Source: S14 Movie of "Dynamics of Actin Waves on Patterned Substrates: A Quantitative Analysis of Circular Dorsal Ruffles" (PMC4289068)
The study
The authors film circular dorsal ruffles (CDRs), actin-based structures that rise from the upper surface of cultured fibroblasts, and compare their dynamics on naturally shaped cells and on cells forced into a disk shape.

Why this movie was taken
It is an example of a single NIH 3T3 mouse fibroblast on a microcontact-printed fibronectin disk (area 3000 µm², surroundings blocked against adhesion), which gives a simple round cell outline. The paper places the nucleus at the centre of such cells. The cell is in serum-containing medium at 37°C, with no growth factor added to stimulate it. Single panel, phase contrast, no fluorescent marker; in phase contrast, CDRs appear dark, and intensity minima correspond to high actin. The printed clock runs from 0.0 to 30.1 min over 153 frames, about 12 s apart. Scale bar 25 µm.

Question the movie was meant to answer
When the cell outline is a disk, where do CDRs appear, and how do they behave over time?

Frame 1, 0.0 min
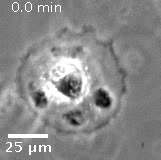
This fibroblast is confined to a fibronectin disk, so its integrins can anchor it only within a round outline about 62 µm across. The thick cell body, with the nucleus and its crowded organelles, makes the strongly contrasted centre, and a thin lamella surrounds it. From other work, circular dorsal ruffles (CDRs) form when Rac and WAVE/N-WASP signalling drives Arp2/3 to build branched actin under the dorsal membrane, pushing it up into walls that travel as waves and help the cell take up membrane and fluid. The disk removes the irregular shape of a spreading cell, so the movie tests where these waves arise and how they move when geometry is simple. Serum probably supplies the background stimulation.

The cell is already active. Three dense, dark patches, probably actin-rich CDR segments, sit in the lamella on either side of and below the cell body, with two fainter ones above it. All lie roughly 20 µm from the disk centre, between the cell body and the margin, so the ruffling seems confined to a ring. Some could be thick vesicle-rich cytoplasm; movement will tell. The margin itself is thin and dark, with irregular peripheral ruffles along its upper and right-hand stretches, a separate actin structure. One frame cannot show direction or speed.

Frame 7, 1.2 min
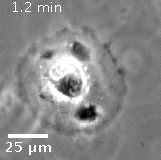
The dorsal actin patches are turning over within a minute, which supports CDRs over thick, vesicle-rich cytoplasm. The cell dismantles the right-hand patch almost in place by about 0.8 min. The left one contracts to a tiny ring and leaves only a trace, perhaps a ruffle closing into a macropinocytic cup, though uptake is not visible.

Meanwhile the lower patch condenses, sheds a small fragment that dies out on its left, and travels around the cell body toward the vacated right side, about 8 µm in 1.2 min (roughly 0.1 µm/s). The upper two strengthen and move apart, the left one heading left while the right one enlarges. Such divergence would fit two fronts from a common origin, but that origin was not recorded.

Motion is mainly lateral, within the ring between cell body and margin. The cell body hardly moves, so this is probably a wave of actin assembly ahead and disassembly behind, not cytoplasm being carried along.

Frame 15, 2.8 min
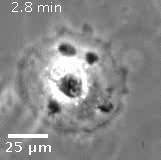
The cell turns one CDR into two. The upper right patch breaks apart by about 1.4 to 1.8 min, and its halves drift a few micrometres in opposite directions around the cell body, the left one growing first and the right one fading before it rebuilds. This is direct evidence that fronts can diverge from one origin. The older upper left patch disappears before the left-moving front reaches it, so it was not lost in a collision.

The lower CDR keeps travelling to the right at roughly 0.1 µm/s, but shrinks abruptly between 1.8 and 2.0 min, then re-extends as a thin crescent. Its actin is probably disassembled behind while assembly continues at a narrow front.

From about 2.0 min a new patch strengthens at the lower left of the cell body, near where earlier ruffling died out. It may be a fresh nucleation or the revived left-hand remnant. Either way, the membrane there can ruffle again within minutes, as expected of an excitable system that recovers after each wave.

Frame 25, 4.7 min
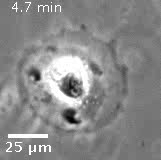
The fibroblast now sends most of its CDRs around the cell body in the same sense, and divides one of them. The lower left patch sweeps below the nucleus toward the right, its densest part covering about 12 µm in 1.9 min (again near 0.1 µm/s). From about 4.0 min it breaks in two: the leading half rebuilds as a dark crescent where a CDR stood at the start, so that membrane has recovered within about 4 min, while a faint trailing half drifts back up the left side. This is a second division into opposing fronts.

The right-hand CDR swells from a crescent into a broad, dense patch by 3.8 min, moves upward, shrinks and is gone by 4.7 min. The upper right front approached it but faded by 3.8 min, still some 20 µm short, so direct collision does not explain either loss; local depletion or inhibition might. A weak patch then reappears near that upper site.

A spot appears on the left at about 3.0 min and strengthens while moving downward. It lies about 7 µm beyond where the first upper left CDR faded near 1.8 min, on the same course at about 0.1 µm/s, so it is probably that wave re-emerging, though fresh nucleation remains possible. The newer upper left CDR, still visible some 20 µm away, cannot have travelled there. All of this stays within the ring.

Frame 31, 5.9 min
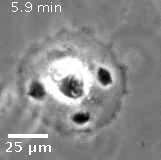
The cell consolidates scattered actin into three dense CDRs spaced around the cell body. On the left, the downward-moving CDR shrinks while the trailing half of the divided lower left CDR strengthens as it travels the other way, at about 0.08 µm/s. The two opposing fronts meet by about 5.3 to 5.5 min and become one compact patch. Most of the membrane beneath it had not ruffled since recording began, so it was probably rested and able to sustain assembly. Whether this is lasting fusion or a brief overlap of two fronts cannot yet be told.

The weak upper right patch darkens sharply by 5.3 min and travels outward and down, about 7 µm in 1.2 min (0.09 µm/s), leaving a fading tail toward the cell body, as expected if actin disassembles behind the front. The lower CDR keeps moving right at a similar speed. The two now run in opposite senses toward each other, still some 30 µm apart, so the shared direction noted earlier was temporary.

The upper left CDR rebuilds until about 5.5 min, then spreads along the cell body and fades. Its assembly has weakened, but a broad, faint front may remain.

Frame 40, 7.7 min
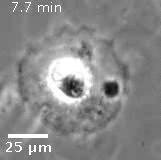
The fibroblast's ruffling falls from three dense CDRs to one, through separate collapses and a rebuild. The left CDR, just formed by fusion, is gone by about 6.5 min without meeting another front, so fusion brought only brief assembly.

The right CDR shrinks to faint specks by 6.7 min, then rebuilds from 7.1 min as a dense patch about 9 µm further along its course. That pace, near 0.08 µm/s, suggests that the wave persisted below visibility, though fresh nucleation is possible. The lower CDR approaches it at about 0.1 µm/s, thins from its rear to a bent crest by 7.1 min, and fragments by 7.5 min, still over 15 µm away. Competition for actin or its activators could link one's loss to the other's recovery, but timing alone cannot show this.

The faded upper left CDR re-forms further along the ring: activity refocuses above the cell body, is densest near 6.7 to 6.9 min, moves right and breaks up.

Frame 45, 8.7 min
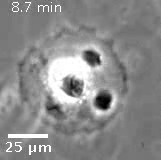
The fibroblast rebuilds from one dense CDR to two, plus a weaker third, because ruffles that looked spent re-form. The right-hand CDR extends downward as specks left from the lower CDR approach it. They join by about 8.1 to 8.3 min into an irregular, partly hollow patch that compacts by 8.5 min. This is a second apparent fusion after a head-on approach, so the lower wave had not simply died at 7.5 min. The patch's centre shifts about 8.5 µm in a minute (0.14 µm/s), but absorbing the specks probably inflates that speed.

The broken ruffle above the cell body condenses from 7.9 min and follows around the ring at about 0.11 µm/s. A thin spike on its leading side becomes a dark front edge, probably concentrated actin assembly.

At the lower left, specks from 7.9 min grow into a dark crescent shifting right. It lies about 12 µm from where the fused left CDR faded, on membrane that last ruffled some 4 to 5 min earlier, when the first lower left CDR crossed it. The site has therefore probably nucleated again after a full rest.

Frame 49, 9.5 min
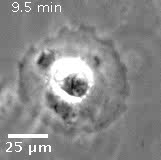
The fibroblast shifts its ruffling from one side of the cell body to the other. The fused right-hand CDR shrinks slightly until 8.9 min, then collapses almost in place to a faint shadow within 12 s and is gone by 9.3 min, probably as its actin disassembles and the raised membrane sinks back. Like the earlier fused CDR, it lasts only about a minute after merging and launches no visible wave. These mergers may therefore be delayed mutual extinction, as expected when excitable fronts meet membrane that each has just used.

The upper right CDR withers as it travels: its leading edge still advances 3 to 4 µm in 0.8 min (about 0.07 µm/s), slightly slower than usual, while its rear dissolves faster, leaving a small remnant. Assembly at the front seems to be failing, perhaps because the membrane ahead, crossed by a CDR minutes before, has not fully recovered.

Meanwhile, specks at the upper left strengthen from about 9.1 min into a patch with a dark outer edge, apparently a fresh nucleation. The lower left CDR keeps its dark crest nearly fixed but spreads rightward, mostly after 9.3 min.

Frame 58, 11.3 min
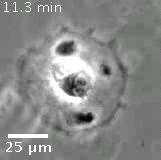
The fibroblast rebuilds three distinct CDRs around the cell body, each regaining dense actin in its own way. The lower left one condenses as it travels: its old crest fades while its front advances steadily below the nucleus toward the right, about 14 µm in 1.8 min (0.13 µm/s). From about 10.9 min its rear thins, as expected for assembly ahead and disassembly behind.

The upper left CDR nearly vanishes by 10.3 min. A passing floating object disturbs the image then, but the lower CDR stays dark, so the loss is probably real. A patch appears about 10 µm away above the cell body by 10.7 min, too fast for the usual wave speed, suggesting new nucleation or regrowth from a faint broad front.

The upper right remnant fades, then re-darkens by 11.1 min about 8 µm further on (0.08 µm/s). The wave had therefore weakened, not ended. It and the lower CDR now approach each other, about 30 µm apart.

The lower right margin sharpens into a thin rim with one projecting spike, probably as peripheral ruffles subside or the edge retracts slightly.

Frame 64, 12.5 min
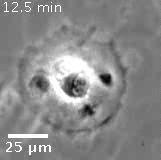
The fibroblast moves its dorsal ruffling around the ring again, losing a CDR above the cell body while starting one on the left. The upper CDR shrinks from its left, drifts about 5 µm to the right and is gone by about 12.3 min, touching no other front. On the left, specks appear by 11.7 min, become a mottled, partly ring-like patch and gain a dark core by 12.5 min. No visible front reached that site, and the upper CDR was moving away, so this is probably fresh nucleation on rested membrane, though an earlier weak front could have survived unseen.

The right-hand CDR enlarges and moves downward at about 0.08 µm/s, so its wave has fully recovered. The lower CDR compacts by 11.7 min, then shifts mainly inward toward the cell body instead of along the ring, and breaks up at 12.5 min. The two are still roughly 15 µm apart, so contact did not cause its break-up; recently used membrane ahead or shared-actin depletion might have.

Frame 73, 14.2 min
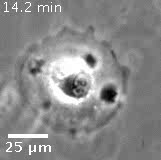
The fibroblast keeps its ring of dorsal waves going by rebuilding CDRs nearly as fast as it loses them, ending with two dense ones on the right. The lower CDR's break-up at 12.5 min was only transient: it recondenses by 13.0 min and moves right at about 0.12 µm/s, then fades by 13.8 min. Meanwhile the right-hand CDR drops to a shadow at 13.0 min, returns as specks a few micrometres lower, and becomes the largest patch. The two come within about 6 µm, edge to edge, at 13.5 to 13.7 min, without visible fusion. Only the right-hand wave survives this near meeting; the other may have reached membrane its opponent had already used, or lost out in a shared actin or activator pool.

The left CDR darkens and sweeps downward until 13.4 min, then slows and withers to a spot, on membrane that ruffled minutes earlier. Specks from 13.6 min form a patch about 11 µm above its starting place, either fresh nucleation or a faint opposite front.

At the upper right, specks from 13.0 min form a ring that closes into a compact patch while shifting inward, perhaps a macropinocytic cup, though uptake is not visible. The upper CDR lost at 12.3 min may have seeded it.

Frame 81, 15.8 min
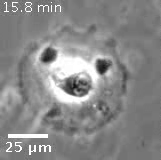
The fibroblast shifts its strongest actin assembly from the right-hand CDR to two CDRs flanking the top of the cell body. The left patch compacts by 14.8 min, then travels up and right, about 11 µm in 1.6 min (near 0.11 µm/s). The withered lower left spot, after dimming at 14.4 min, moves the opposite way, down and right, and broadens into a weaker streak. Their divergence favours my earlier suggestion of two fronts from one left-hand origin, although independent nucleation remains possible.

The upper right CDR almost vanishes by 14.8 min, shows specks at 15.2 min, and by 15.8 min is dense about 8.5 µm further around the ring (0.09 µm/s). This again suggests that a weak wave can persist below visibility and then re-amplify.

The right-hand CDR creeps downward, shrinks and breaks up by 15.2 min without touching another front. Small ring-like profiles remain near its path, perhaps ruffle remnants or macropinosomes, but internalisation cannot be seen.

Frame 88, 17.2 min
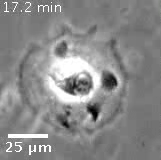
The fibroblast restores four CDRs around the cell body, mainly because weak remnants regain dense actin. The broken right-hand CDR darkens from 16.2 min and condenses, then moves leftward below the cell body at about 0.09 µm/s. Its small ring-like profiles were therefore probably ruffle remnants that re-amplified, rather than macropinosomes. The upper left CDR almost vanishes by 16.6 min but re-forms about 9 µm further around the ring by 17.2 min. That matches the usual 0.1 µm/s and again favours a wave surviving below visibility.

The upper right CDR swells until 16.2 min, then compacts as it advances down the right side, about 10 µm in 1.4 min (0.12 µm/s). It follows the lower right CDR without catching it.

The lower left streak moves right and outward, sharpening to a dark tip while its rear thins, so assembly is probably concentrated at that front. It now faces the lower right CDR across about 18 µm of membrane, while the other three share the opposite sense of travel.

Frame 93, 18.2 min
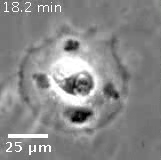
The fibroblast brings two opposing actin waves together below the cell body, the third apparent fusion of this kind. The lower left and lower right CDRs bend into crescents facing each other across paler membrane at 17.6 min, join by about 18.0 min, and condense into one very dense patch. Their facing edges close roughly 10 µm in 0.8 min, about 0.1 µm/s each, so neither wave visibly speeds up before contact. The two earlier fusion products died within about a minute, so the density may be a brief overlap before mutual extinction.

Meanwhile a new CDR grows on the left from about 17.6 min, near where earlier ones began. No visible front reached it, so this rested membrane has probably nucleated again.

The upper CDR passes through a broken, ring-like stage and advances about 7 µm to the right (0.11 µm/s). The right-hand one follows down at a similar speed, but shrinks and pales, keeping dense actin mainly at its outer leading tip.

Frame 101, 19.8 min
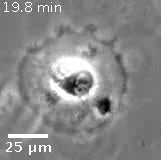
The fibroblast loses its fused CDR below the cell body and concentrates dense actin in the right-hand wave. The fused patch stays dark until 18.4 min, then collapses almost in place, leaving a trace by 19.0 min and launching no visible front. This third short-lived merger strengthens the case for delayed mutual extinction, as expected if each wave meets membrane the other has just made refractory.

The right-hand CDR shrinks at 18.4 min, then recondenses as the fused one collapses, which fits a shared actin or activator pool without proving it. It advances about 10 µm in 1.6 min (0.11 µm/s), forming a dark crescent at 19.6 min before compacting. The left CDR moves down about 12 µm (0.13 µm/s) but pales to mottled specks. These two now converge, some 30 µm apart, on the membrane just vacated.

The upper CDR dies by about 19.2 min. Specks appear roughly 11 µm to its right by 19.6 min, too far for ordinary travel from its last visible core, so fresh nucleation or a broad, faint front is likely.

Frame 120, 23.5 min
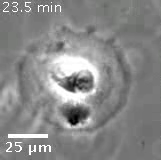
The fibroblast empties most of its ruffling ring and ends with one very dense CDR below the cell body. The convergence I expected there is not a clear head-on meeting: the lower right CDR vanishes by 21.0 min, still about 30 µm from the left one, which spreads outward and is lost by 22.9 min. From about 22.0 min, however, specks below the nucleus and a faint, mottled arc reaching across from the fading left CDR draw together around a paler centre. They fill in by about 23.3 min and condense where the fused CDR collapsed over 4 min earlier. This patch may be carried mainly by the left wave, may include the vanished right-hand wave (which would need about 0.12 µm/s), or may be fresh nucleation on recovered membrane.

The upper right CDR moves down at about 0.1 µm/s. A dense patch appears ahead by 21.7 min, too far for ordinary travel from either neighbour, so probably new. They join by 22.3 min, compact and disappear by 23.5 min, a fourth short-lived merger.

At the upper left, a new patch splits by 21.7 min: one part fades moving downward, the other travels up and right, again suggesting divergence from one origin.

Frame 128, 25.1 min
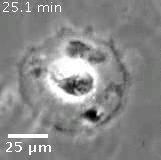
The fibroblast refills its largely emptied ring from two CDRs to five sites of dorsal actin. New specks appear at the upper right by 24.3 min and on the left and right by 24.5 to 24.9 min. No visible front had reached these places (the upper CDR was almost 20 µm from the upper right one), so this is probably near-simultaneous nucleation on rested membrane, although faint survivors could have seeded it. The upper right patch passes from ring to denser patch almost in place.

The lower CDR loses its inner part by 24.1 min, stretches right, then tapers behind a dense leading end, covering about 11 µm in 1.6 min (0.12 µm/s). This rightward travel matches the sense of the lost left wave, so the patch probably continues that wave, though fresh nucleation remains possible. It now faces the mottled right patch.

The upper CDR breaks into specks, re-forms through a ring and advances right at about 0.11 µm/s, almost touching its new neighbour.

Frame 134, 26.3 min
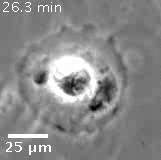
The fibroblast gathers its dorsal actin on the right while the upper ring empties. The upper CDR runs into its nearly stationary neighbour by about 25.5 min; their joint patch shrinks to a spot by 25.9 min and is almost gone by 26.1 min, the fifth short-lived merger. This was not a clear head-on meeting, so recently used membrane or actin competition may suffice to end it. Specks then appear some 13 µm further around the ring, too far for ordinary travel from that spot, so they may be new nucleation.

The mottled right patch passes through an arch and fills in from 25.7 min, almost in place. The lower CDR narrows to a dense bar and advances toward it, about 6 µm in 1.2 min (0.09 µm/s). By 26.3 min they meet as a curved band with a paler interior, apparently starting another fusion.

The left specks grow into a broad patch by 25.7 min, which compacts while shifting downward, so nucleation there has become a probable travelling wave.

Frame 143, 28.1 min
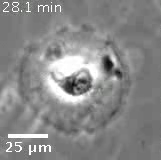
The fibroblast's latest merger does not end in extinction: the fused ruffle stretches along the right side, splits, and one half survives. The joined CDRs take in the specks ahead of them by about 26.9 min, forming a band beside the cell body. Its dense lower end keeps advancing, about 11 µm in 1.4 min (0.13 µm/s), while the upper end stays nearly in place, so the lower wave probably carries on through the junction. The band pinches in two by 27.7 min. The inner half is gone by 28.1 min, while the upper right half becomes very dense and gains a small companion near the margin. Mutual extinction is therefore not the rule I had suggested; recovered membrane under the specks, or actin freed by the dying half, may have spared this one.

The left CDR fades by about 27.3 min, so its wave was brief. Specks then grow into a mottled patch at the upper left, nearly 19 µm away, probably fresh nucleation, although a faint opposite front from the left site remains possible.

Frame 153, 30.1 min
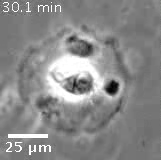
The fibroblast splits its dense right-hand CDR into two opposing waves, then brings one into another collision. The main patch pales, thins from its rear and moves up and left at about 0.14 µm/s. Its small companion, which I had treated as minor, becomes very dense by 28.5 min and moves down along the right side, about 9 µm in 2 min (0.08 µm/s). One merger has thus led to two diverging fronts, further evidence that fusion need not end in extinction.

The upper left patch darkens by 28.5 min, confirming a new CDR, and moves right at about 0.13 µm/s, opening into a C shape by 29.5 min. It joins the left-moving front by 30.1 min as a mottled oval; the recording ends before its fate is clear. Lower left specks grow into a patch, either fresh nucleation or the lost left wave re-emerging.

Throughout, the disk-shaped cell has kept its CDRs between cell body and margin, travelling mainly around that ring and recurring within minutes, as expected of an excitable actin system.

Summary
This unstimulated fibroblast, held in a round outline by fibronectin, keeps building and dismantling actin-rich dorsal ruffles for 30 min. From other work, CDRs depend on Rac (PMC5902610) and on N-WASP, and have been modelled as excitable waves or as fronts in a bistable system with feedback and inhibition (PMC5481797); this movie cannot decide between these. The CDRs run around the thick cell body in both senses, usually at 0.08 to 0.14 µm/s. The cell body stays in place, so assembly ahead and disassembly behind probably move them. Until about 21 min, nearly all new CDRs arise on the left half of the ring, and several send waves both ways, by division at about 2 and 4 min. Most opposing waves then meet on the right or below the cell body. The number of dense CDRs falls to one at 7.7, 19.8 and 23.5 min, before the ring refills by about 25 min. Five mergers faded soon afterwards, but that of 26.3 min stretched, split and left a surviving half. A given patch of membrane typically rests 3 to 6 min (median nearly 5) and ruffles about every 5 to 6 min, as expected of a system that must recover after each wave.

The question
In this disk-shaped cell, CDRs appear in a ring of lamella between the cell body and the margin. They travel mainly around it in opposing waves, splitting, meeting, fading and recurring. The 0.0, 7.7, 14.2, 19.8 and 30.1 min frames show the confinement; the 17.6 to 18.4 min frames show a head-on meeting, whose product collapses by 19.0 min. The movie answers clearly where CDRs appear and that they recur. It answers only partly how they behave: faint fronts drop out of view, so nucleation and re-emergence are often indistinguishable. Another cell from the study, disk-shaped by chance, instead shows a wave orbiting the nucleus repeatedly in one sense over part of its recording, so a round outline permits circling but does not fix its pattern. One patterned cell cannot show that the disk causes the behaviour.

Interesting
1. Mergers end differently: most die within about a minute, but one survives. In an irregular cell from the study, two closed CDRs lose their facing walls on contact and keep their outer walls as one ring. Here the compact CDRs may have little outer wall left to survive. Local recovery time or available actin could also decide the outcome. I am fairly sure of the outcomes, not the cause. Imaging F-actin with a Rac or PIP3 reporter, or triggering fronts optogenetically at set intervals, would test this.

2. CDRs nearly vanish, then reappear further along at roughly normal wave speed. One such chain runs from the upper left at 5.0 min, over the top and down the right side, to the head-on meeting at 18.0 min: more than half the ring at about 0.09 µm/s, with nearly complete fades around 10 and 13 min and a weaker one near 15.5 min. A weak wave probably persists below phase-contrast visibility. Confidence is moderate, because repeated nucleation can look similar. Confocal imaging of LifeAct and Arp2/3 at the dorsal surface would show whether a front is continuous.

3. New CDRs favour the left half of a cell whose outline is round, until sites on the right join in after about 21 min. The membrane there may be rested longest, since waves usually meet on the other side, or the cell may keep a hidden polarity. Confidence in the bias is fair, in the cause low, from one cell. Repeating the disk assay with centrosome and Rac markers would distinguish these.

